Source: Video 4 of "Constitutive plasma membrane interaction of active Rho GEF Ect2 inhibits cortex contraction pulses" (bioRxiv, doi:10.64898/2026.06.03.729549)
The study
The authors express Ect2 variants in human U2OS osteosarcoma cells in interphase and film Rho activity and myosin, to test how active Ect2 outside the nucleus affects contractility of the cell cortex.

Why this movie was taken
Other movies in the study used TIRF, which shows only the cell's attached underside; this one covers the whole cell volume. The cells stably express mCherry-Myosin-IIA (magenta, the contractile motor protein) and are transfected with EGFP-ΔN-Ect2 (green, labelled dN-Ect2), a truncated, constitutively active Ect2 lacking its autoinhibitory region and nuclear localization signal. Live spinning disk confocal z-stacks (0.4 µm steps) are shown as brightest-point 3D projections. Left, "3D-View": tilted view; right, "Side-View": the same cell from the front (x horizontal, z vertical). The caption calls these top and bottom panels, but the frames show them side by side. One stack every 20 s, 120 time points; printed clock 00:00 to 39:40 min:sec. The caption gives a 5 µm scale bar, but none is evident in the frames checked.

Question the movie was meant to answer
Where in the cell volume is myosin-IIA found over time, and does the cell body change shape or position?

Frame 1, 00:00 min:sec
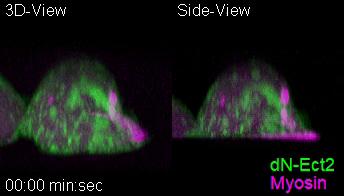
Rho GTPase drives contraction of the cell cortex. Once loaded with GTP, it promotes actin assembly through formins and, through ROCK, activates myosin-IIA, whose filaments pull on actin. In interphase, Ect2, which activates Rho, is normally autoinhibited and mostly held in the nucleus, becoming important at the cortex during division. This U2OS cell instead expresses a truncated Ect2 without those restraints, so the experiment asks where an interphase cell contracts, and whether its body deforms or moves, when active Ect2 has access to the cytoplasm and cortex. Rho itself is not labelled; myosin reports the contractile output.

The cell is already polarized. It sits as a tall dome on the substrate, touching a neighbour, and its myosin is concentrated on the flank away from that neighbour. There, myosin forms a dense sheet along the attached underside, strongest at the cell's edge, and a column rising about halfway up the cell, so the contractile machinery is not only basal. A thin myosin strand and an isolated spot lie elsewhere. dN-Ect2 is spread more widely and patchily, brightest in an arc around a dimmer region that may be the nucleus. Its overlap with the myosin column could partly reflect projection through depth. One time point cannot show whether this myosin is stable or moving.

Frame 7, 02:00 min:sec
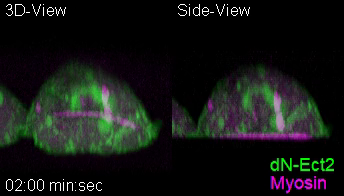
The contractile zone is travelling around the base of the cell, and the edge it leaves is relaxing. Myosin-IIA fades from its dense patch at the edge away from the neighbour, while the thin strand noted earlier proves to be the front of a band that lengthens steadily toward the neighbour, apparently along the far margin of the attached base. As myosin leaves, the pinched flank fills out, its edge advances past the remaining myosin, and the dome becomes slightly lower and broader. Cytoplasm is probably being pushed into the less tense side.

A likely explanation is successive myosin assembly ahead and disassembly behind, following a moving zone of Rho activity. In other systems, such waves combine self-amplifying Rho activation with delayed inhibition. Sliding of existing filaments is not excluded. The upright myosin column largely persists and shifts only slightly inward. It now lies within the cell outline, so it may be internal or on the far cortex rather than on that flank.

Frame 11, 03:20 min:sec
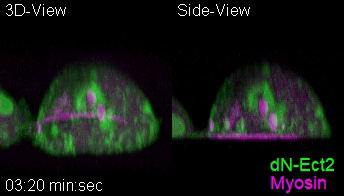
The contractile zone has reached the side facing the neighbour, and that side now contracts. The basal myosin-IIA band extends to the neighbour-facing edge while its opposite end thins and shortens, and a diffuse myosin patch builds above its leading part in the last 40 seconds. Over the same period, that edge pulls inward and its flank steepens, leaving only a thin bridge to the neighbour. The opposite edge holds its place with a fuller, rounder flank, so the dome narrows and its bulk shifts away from the contracting side, reversing the earlier asymmetry. Rising cortical tension probably pushes cytoplasm toward the relaxed side, though weakened adhesion could also help the edge retract.

The upright column is less stable than it first looked: it shortens, leans toward the neighbour and separates into two spots. Its shift matches the band's direction, but it could be carried by the deforming cell rather than reassembled. dN-Ect2 stays broadly distributed, so myosin's movement does not simply follow wholesale relocation of the activator.

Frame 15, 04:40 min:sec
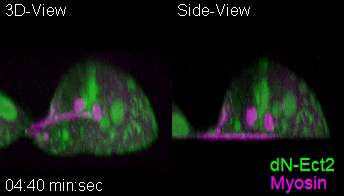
The neighbour-facing side now contracts both at its base and on the flank above. Basal myosin-IIA extends past the dome into the thin attached foot beside the neighbour, while its trailing end keeps shortening. The diffuse patch, which already lay well above the base, shifts outward and condenses into a streak along that flank that joins the base by 04:40, as the flank turns from convex to concave. Myosin there therefore gathered on the flank itself rather than simply climbing from below. The opposite edge holds its place, so the dome narrows and rises slightly. Local cortical tension is probably squeezing cytoplasm upward and toward the relaxed side, while adhesion pins the foot.

The two myosin spots persist as compact bodies. The upper one drops and moves toward the neighbour faster than the lower, so they now sit side by side. They are probably internal structures or aggregates carried by the deforming cell, not part of the travelling zone.

The dN-Ect2 arc closes into an upright column as a rounded dN-Ect2 body becomes distinct beside it, which makes the earlier reading of the dim region as a nucleus doubtful. The cell's contents are being rearranged, though rotation could contribute in projection.

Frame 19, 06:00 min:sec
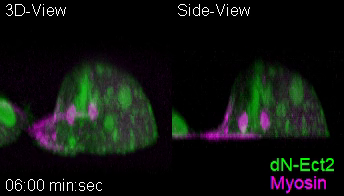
The contractile zone is turning the corner at the neighbour-facing end of the cell, which supports travel around the base over one-way movement toward the neighbour. Basal myosin-IIA keeps fading from the trailing part of the far-margin band, while it fills the foot as a mesh and then spreads along the near margin. Assembly ahead and loss behind remain the likeliest explanation. The streak on the flank persists as that flank pulls inward and steepens; the opposite edge still holds, so the dome narrows further.

The two myosin bodies and the dN-Ect2 column drift toward the neighbour, whereas the rounded dN-Ect2 bodies move away from it, the largest also rising. The contents therefore do not shift as one block. They may be circulating in the same sense as the zone, but projection hides their depth.

Myosin also appears along the neighbour's facing edge and base, suggesting that this cell has its own changing contractility; whether the two are coupled is unclear.

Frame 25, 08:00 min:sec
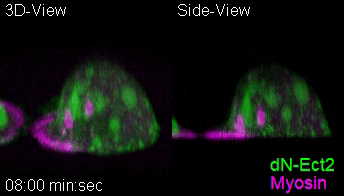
The contractile zone is consolidating as it rounds the neighbour-facing corner, and the cell is beginning to bulge behind it. Myosin-IIA clears from the middle of the foot and condenses into a smooth rim. Its trailing end disappears from the far margin beneath the dome, while its near-margin front advances early, then nearly stalls and brightens. From about 07:40, a myosin-poor protrusion containing dN-Ect2 swells from the far side just behind the trailing end, as expected if cortex relaxes there and pressure pushes it out.

The streak on the flank fades, leaving contraction mostly basal again, and the dome lowers slightly. The opposite edge remains nearly fixed.

A small dN-Ect2 body near the base, initially steady, moves along the near side away from the neighbour after 07:00, staying ahead of the myosin front. The myosin bodies still drift slowly the other way, which strengthens the case for circulating contents. The neighbour now builds its own myosin rim on its facing side, though coupling remains unproven.

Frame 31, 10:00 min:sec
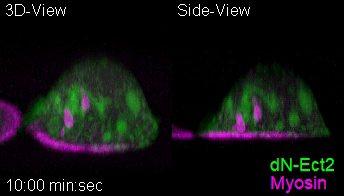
The contractile zone resumes its circuit, running along the near margin away from the neighbour, while the side it has just squeezed relaxes and refills. Myosin-IIA disappears from the far arm of the foot's rim. Its near-margin front breaks out of its near-stall at about 08:40, advancing faintly at first and then brightening until it underlies most of that margin.

Over the same minutes, the far-side protrusion spreads over the foot and fills it with dN-Ect2-containing cytoplasm. The neighbour-facing flank changes from steep and concave to a broad slope, and the dome widens. This reversal fits local, cyclic contraction, with cytoplasm probably pushed into the newly relaxed side.

dN-Ect2 puncta along the near margin fade as myosin arrives, and the dN-Ect2 signal drops behind the front where myosin is strongest. The activator therefore does not gather in the contractile zone; it appears to give way to it, although thinning of the squeezed margin would also lower its projected signal.

The small dN-Ect2 body keeps moving away from the neighbour but is now overtaken by the front, so it is not being pushed ahead of it. The myosin bodies barely move, supporting their independence from the zone.

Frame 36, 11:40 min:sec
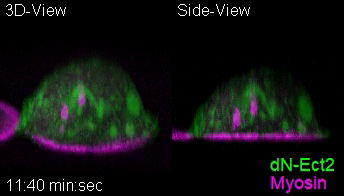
The contractile zone has rounded most of the base, and the side away from the neighbour is beginning to contract again. Myosin-IIA fills the rest of the near margin by about 11:00, then brightens toward that far corner, while its trailing end next to the neighbour thins. Near the new front, the lower flank draws inward and steepens, leaving a thin attached foot, much as the neighbour-facing side did earlier. The neighbour-facing flank, now relaxed, swells and becomes convex as the dome lowers. The near mirror image of the earlier shape supports a travelling zone that squeezes cytoplasm toward whichever side is relaxed.

The granular dN-Ect2 at the far corner is replaced by a myosin-dominated band as the front arrives, repeating the order along the near margin. The activator signal falls where the motor gathers, so the two alternate around the base instead of peaking together.

The two myosin bodies rise slightly and drift toward the neighbour, the lower one separating from the basal band, while the small dN-Ect2 bodies near the base keep moving the opposite way. This again favours circulating contents over displacement as one block.

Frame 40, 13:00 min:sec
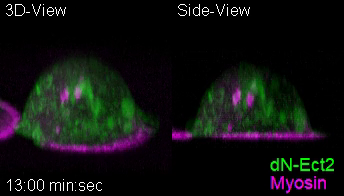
The contractile zone has come nearly full circle and is squeezing the side away from the neighbour, where myosin began at 00:00. Basal myosin-IIA broadens over the foot there, while its trailing end withdraws from the neighbour-facing part of the near margin. The contracting flank moves inward and becomes concave in the tilted view. The neighbour-facing flank rounds out, and the apex shifts toward the neighbour and rises slightly. By 13:00 a small dN-Ect2-containing bulge appears just behind the trailing end, again suggesting outflow where cortex has relaxed.

The contents tilt with the cell: the myosin body nearer the neighbour climbs steadily past the other, while the large dN-Ect2 body on the contracting side sinks. Opposite vertical movements accompanied contraction of the neighbour-facing side, so rocking driven by alternating contraction probably contributes alongside any circulation. The small basal dN-Ect2 body also stops moving away from the neighbour, weakening the idea of uniform circulation. A small myosin spot that had sat just beneath the climbing body is left behind near the base, so the two are separate or only loosely linked.

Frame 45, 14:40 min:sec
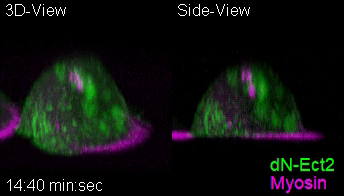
The contractile zone is leaving the near margin and concentrating on the side away from the neighbour, so the cell's newly freed edge relaxes outward. The myosin-IIA band's trailing end withdraws steadily past the middle of that margin. Behind it, the small bulge seen at 13:00 widens into a rounded lobe filled with granular dN-Ect2. Meanwhile, myosin spreads over the opposite foot and replaces the dN-Ect2-containing fringe toward the far corner. The flank above moves inward and straightens, narrowing the dome. Refilling that again follows myosin loss supports pressure-driven outflow into relaxed cortex.

Both myosin bodies climb toward the apex, closing up into a tilted pair, and a dN-Ect2 body rises beside them, while the large one near the contracting flank moves inward and sinks slightly. This fits the contents rocking or rotating with the deforming cell.

The neighbour's myosin rim fades along its far arm but persists on the near arm, so its contractility may also be travelling.

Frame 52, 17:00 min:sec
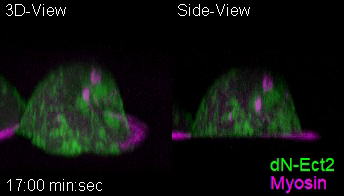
The contractile zone has nearly completed its circuit, gathering on the side away from the neighbour while most of the near margin relaxes. Myosin-IIA's trailing end withdraws quickly until about 16:00, then more slowly, leaving a compact crescent in the foot. A faint, myosin-containing streak extends from the foot's far side along the lower dome, resembling the strand at 00:00, so a second lap may be starting.

Granular dN-Ect2 fills the vacated near margin and forms a second small lobe, consistent with continued outflow. Meanwhile, the neighbour-facing flank rounds out and the foot draws in slightly. The dN-Ect2 brightening where myosin has just left shows that high projected activator signal alone does not predict imminent myosin arrival.

The two myosin bodies reverse course, moving away from the neighbour and later sinking apart. Having earlier moved toward it and climbed, they trace a partial loop, favouring rotation or rocking of the contents over steady transport.

The neighbour's dN-Ect2-containing body swells toward this cell as its myosin rim shrinks to the near arm, suggesting its own local relaxation.

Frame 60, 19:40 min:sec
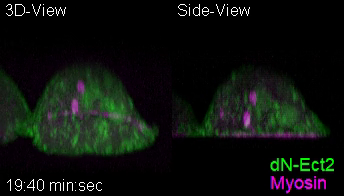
The contractile zone has completed one circuit and is starting a second, so the recently squeezed side away from the neighbour is relaxing. Myosin-IIA drains from the near part of the foot first, then largely clears the crescent by 19:20. The streak noted at 17:00 lengthens along the far margin toward the neighbour as a thin, beaded band, much as at 02:00, giving a lap of roughly 17 minutes. A repeat along the same path suggests a self-sustaining cycle, probably of Rho activation and delayed inhibition, rather than a single contraction.

As the crescent fades, dN-Ect2-containing cytoplasm spreads from the near corner across the foot, and that flank becomes a broad slope. The neighbour-facing edge draws inward while myosin there is still sparse, so its retreat may begin as volume shifts into the relaxed side.

Both myosin bodies sink and move toward the neighbour, resembling their first-lap motion and favouring recurrent rotation or rocking. Meanwhile, the neighbour's remaining myosin rim largely fades and its body swells further.

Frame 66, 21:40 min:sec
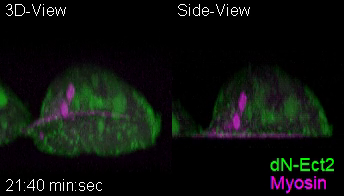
The second circuit is reproducing the first: the contractile zone has reached the neighbour-facing side and is squeezing it about 17–18 minutes after the matching stage. Along the far margin, the beaded myosin-IIA band becomes more continuous, reaches the bridge to the neighbour by about 20:40, and withdraws from the opposite corner. Diffuse myosin appears on the neighbour-facing flank by 20:20, above the leading part of the basal band, which already lies beneath it. As on the first lap, the flank is recruited where the basal zone has arrived, so this is a local upward extension of the zone rather than a separate site; projection hides how it is linked to the base.

That flank then steepens, leaving a thin foot, while the side just freed of myosin swells from a concave slope into a convex bulge, fastest after 20:40. Its edge barely advances, so cytoplasm is probably filling relaxed cortex upward over a pinned base. By 21:40 the flank patch has spread into a fainter sheet.

The two myosin bodies close into a tilted pair nearer the neighbour, and the large rounded dN-Ect2 body re-emerges and rises on the relaxing side. This again favours recurrent rocking or rotation of the contents.

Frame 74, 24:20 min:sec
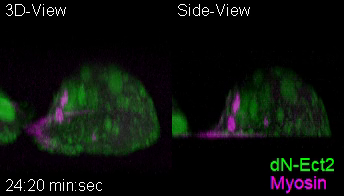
The contractile zone is turning the neighbour-facing corner for a second time, about 18 minutes after it first did so. Myosin-IIA condenses in the foot and, by 24:20, reaches the adjoining near margin as a loose mesh, while its trailing end shortens along the far margin. The flank above, again lined by a faint myosin streak, pulls inward and becomes concave; the opposite flank rounds out and the apex shifts toward it, consistent with cytoplasm moving into the relaxed side.

Granular dN-Ect2 brightens along the neighbour-facing part of the near base from about 22:40 to 23:20, then begins to decline there as myosin enters. In the foot, where myosin is condensing, dN-Ect2 has already fallen low. This repeats the first-lap alternation: activator signal is high in the relaxed margin and lost where the motor accumulates, not concentrated with it. Rho activity itself remains unseen.

The large dN-Ect2 body rises steadily, while a small myosin spot travels from the foot along the near side, away from the neighbour, well ahead of the front. The paired myosin bodies drift slightly the other way, so circulation probably accompanies rocking.

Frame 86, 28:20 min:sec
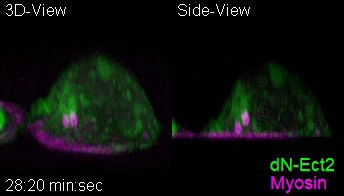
The contractile zone is sweeping along the near margin for a second time, while the neighbour-facing side behind it relaxes and refills. Myosin-IIA clears from the far margin by 25:40 and first consolidates in the foot. It then advances away from the neighbour, fastest after 26:20, until it underlies most of the near margin. The front lags its first lap by about 18 minutes, so the cycle keeps its pace. From about 27:00 a myosin-poor, dN-Ect2-containing protrusion swells again on the far side, and that flank relaxes into a slope as the dome rises to a more pointed apex.

A narrow dN-Ect2 rim persists just ahead of the front and overlaps its tip, then falls almost to background as myosin strengthens at each point. The brief overlap marks the changeover; the established contractile zone is the part of the margin poorest in dN-Ect2. Squeezing cytoplasm out of the margin could contribute to that loss.

The paired myosin bodies sink side by side and shift away from the neighbour, while the large dN-Ect2 body reaches the apex. The neighbour rebuilds its myosin rim and its facing body draws back, suggesting a similarly timed cycle, though not necessarily coupling.

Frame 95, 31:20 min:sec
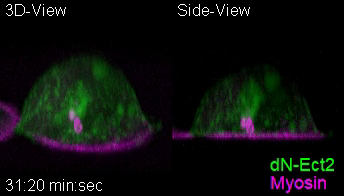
The contractile zone reaches the side away from the neighbour for a second time and begins squeezing it, about 18 minutes after the matching first-lap stage. Myosin-IIA fills the remaining near margin by about 29:20, then thickens around the corner into the foot, while its trailing end withdraws from the neighbour-facing foot. That freed side inflates steadily from a slope into a convex bulge. The opposite flank is drawn inward and steepens above a thin foot, and the dome lowers slightly, as expected if cytoplasm shifts into relaxed cortex. Again, dN-Ect2 at the advancing front gives way to a myosin-dominated band.

The contents repeat less punctually. The myosin bodies rose toward the neighbour at this stage before; now they remain low and shift slightly away as one sinks, together with the adjoining dN-Ect2 column. The timing of internal motion relative to the cortical cycle therefore varies from lap to lap. The lower body resolves as a ring, perhaps a vesicle or hollow aggregate.

The neighbour's facing side keeps a strong myosin rim as its dN-Ect2-containing body withdraws, consistent with its own contraction.

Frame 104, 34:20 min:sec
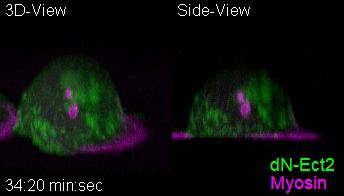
The contractile zone is concentrating on the side away from the neighbour for a second time, and freshly relaxed cortex bulges out behind it. Myosin-IIA's trailing end withdraws along the near margin, slowly at first and faster after 33:20. Granular dN-Ect2 brightens at the vacated neighbour-facing corner from about 32:20, then spreads into a rounded lobe by 34:20, as at 14:40. This again fits pressure-driven outflow where tension drops, although dN-Ect2 could also be accumulating there.

Meanwhile, myosin spreads across the opposite foot, replacing its dN-Ect2 fringe, and a faint streak lines the flank above. That flank moves inward and steepens, so the dome narrows and its bulk shifts toward the neighbour.

Both myosin bodies climb, fastest after 32:40, while the large dN-Ect2 body moves toward the neighbour and blurs. Their ascent returns about one lap after the first, though somewhat late relative to the cortical zone, so rocking or rotation of the contents recurs with the cycle.

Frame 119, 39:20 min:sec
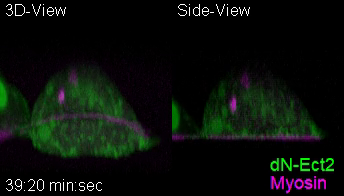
The contractile zone completes its second lap and starts a third, with a period of about 18–19 minutes, so this behaves as a sustained oscillator. Myosin-IIA leaves the near margin by about 36:00. A thin far-margin band appears while the foot crescent is still strong; the crescent then drains, fastest after 37:40, as the band runs to the bridge with the neighbour by 39:20. Assembly ahead therefore overlaps disassembly behind.

Granular dN-Ect2 follows the retreating myosin around the near base and into the vacated foot. The flank there relaxes from steep to a broad slope, while the neighbour-facing edge draws inward before much myosin is visible there.

The myosin bodies climb to near the apex by 36:40, then part: one sinks toward the neighbour as the other stays high and dims, perhaps near the limit of the imaged depth. A rounded dN-Ect2 body descends the neighbour-facing side to the base, favouring rotation of the contents over simple rocking.

The neighbour's myosin rim shrinks and its body swells, as in the previous lap. Overall, contraction circles mainly basally, while the body sways in place.

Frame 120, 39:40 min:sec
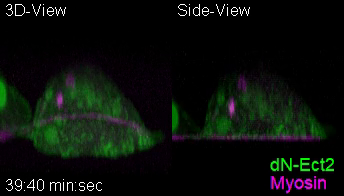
The third lap continues without interruption. In these 20 seconds, myosin-IIA withdraws a little further from the corner away from the neighbour, where dN-Ect2-containing cytoplasm takes its place and the foot's tip extends slightly outward. The far-margin band still reaches the bridge to the neighbour. The neighbour-facing edge draws in slightly, still without a strong local build-up of myosin, consistent with volume shifting into the relaxed side.

Both myosin bodies sink slightly and move toward the neighbour, while the rounded dN-Ect2 body near the base shifts away from it. Opposite motion high and low in the cell supports rotation of the contents, though one short step is weak evidence alone.

Across the movie, then, myosin-IIA is mainly in a basal zone that circles the attached margin, with brief extensions up the flanks and two compact bodies inside. The cell body deforms rhythmically, swaying over a largely fixed base rather than migrating. How Rho sets this rhythm remains inferred.

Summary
In this interphase cell, expressing Ect2 freed from autoinhibition and nuclear confinement, contraction behaves as a sustained travelling oscillation. Myosin-IIA starts on the side away from the neighbour (00:00), runs along the far margin, contracts the neighbour-facing side (about 03:20–08:00), and returns along the near margin (08:40–14:40). A second lap begins at about 17:00–19:40 and a third by about 36:00–39:20; the pattern repeats best after about 18.7 minutes. Myosin appears ahead while it clears behind, so successive assembly and disassembly is likelier than sliding of one fixed band. Where myosin gathers, the flank draws in and steepens; where it leaves, cortex swells or bulges, probably because pressure pushes cytoplasm into the less tense side. The dome's bulk therefore swings by about a fifth of the base width each lap over a largely fixed base. dN-Ect2 alternates with myosin: around the neighbour-facing, near and away margins its signal is lowest where myosin is highest. A loop in which the activator gathers with active Rho, as GEF-H1 does in contraction pulses (PMC7710677), would instead predict that the two rise together, so what sustains this wave is open; neither Rho activity nor an inhibitor was imaged here.

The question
The movie answers this clearly for the main pattern. Myosin-IIA is mostly in a basal zone circling the attached margin: away from the neighbour at 00:00, facing it at 08:00, back by 14:40, along the near margin again at 28:20, and along the far margin at 39:40. It appears briefly on the flank above the zone (04:40, 20:20), and two compact bodies persist higher up without circling the margin as the zone does. The cell body rocks rhythmically, its bulk farthest from the neighbour at about 07:20 and 25:40 and nearest it at about 14:20 and 34:40, with no sustained migration. The answer is partial on depth, because projection cannot fully separate cortical from internal myosin, and on cause, because this movie has no control or perturbation. In the study's TIRF movies, an EGFP control cell shows scattered myosin patches rather than a circling zone.

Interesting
The activator and its expected output are out of phase. Myosin and dN-Ect2 at most of the margin are strongly anticorrelated with little delay. A thin, squeezed foot holds less cytoplasm, which could explain part of this. But the study's TIRF movies, which largely exclude cell thickness, show the same separation of Ect2 from the Rho sensor and myosin. I am confident of the alternation, not of its cause; contraction might exclude or release dN-Ect2. Imaging a volume marker with dN-Ect2, and blocking myosin, would test this.

Cell contents appear to rotate with the wave. The myosin bodies and rounded dN-Ect2 bodies rise, sink and shift on each lap, and combining the two views suggests that a myosin body moves around the cell in the same sense as the zone. I am fairly confident of the recurrent motion, less so of rotation over rocking, because depth is only estimated. Tracking organelles in unprojected stacks, with and without ROCK inhibition, would test this.

The neighbour's facing myosin rim builds from about 06:00, is strongest near 14:00, largely gone by 19:40, strong again near 33:00 and shrinking by 39:20. It therefore cycles with a similar period, peaking several minutes after this cell's facing side contracts. Coupling is unproven. Comparing phases in many touching and separated pairs, or cutting the bridge, would test it.

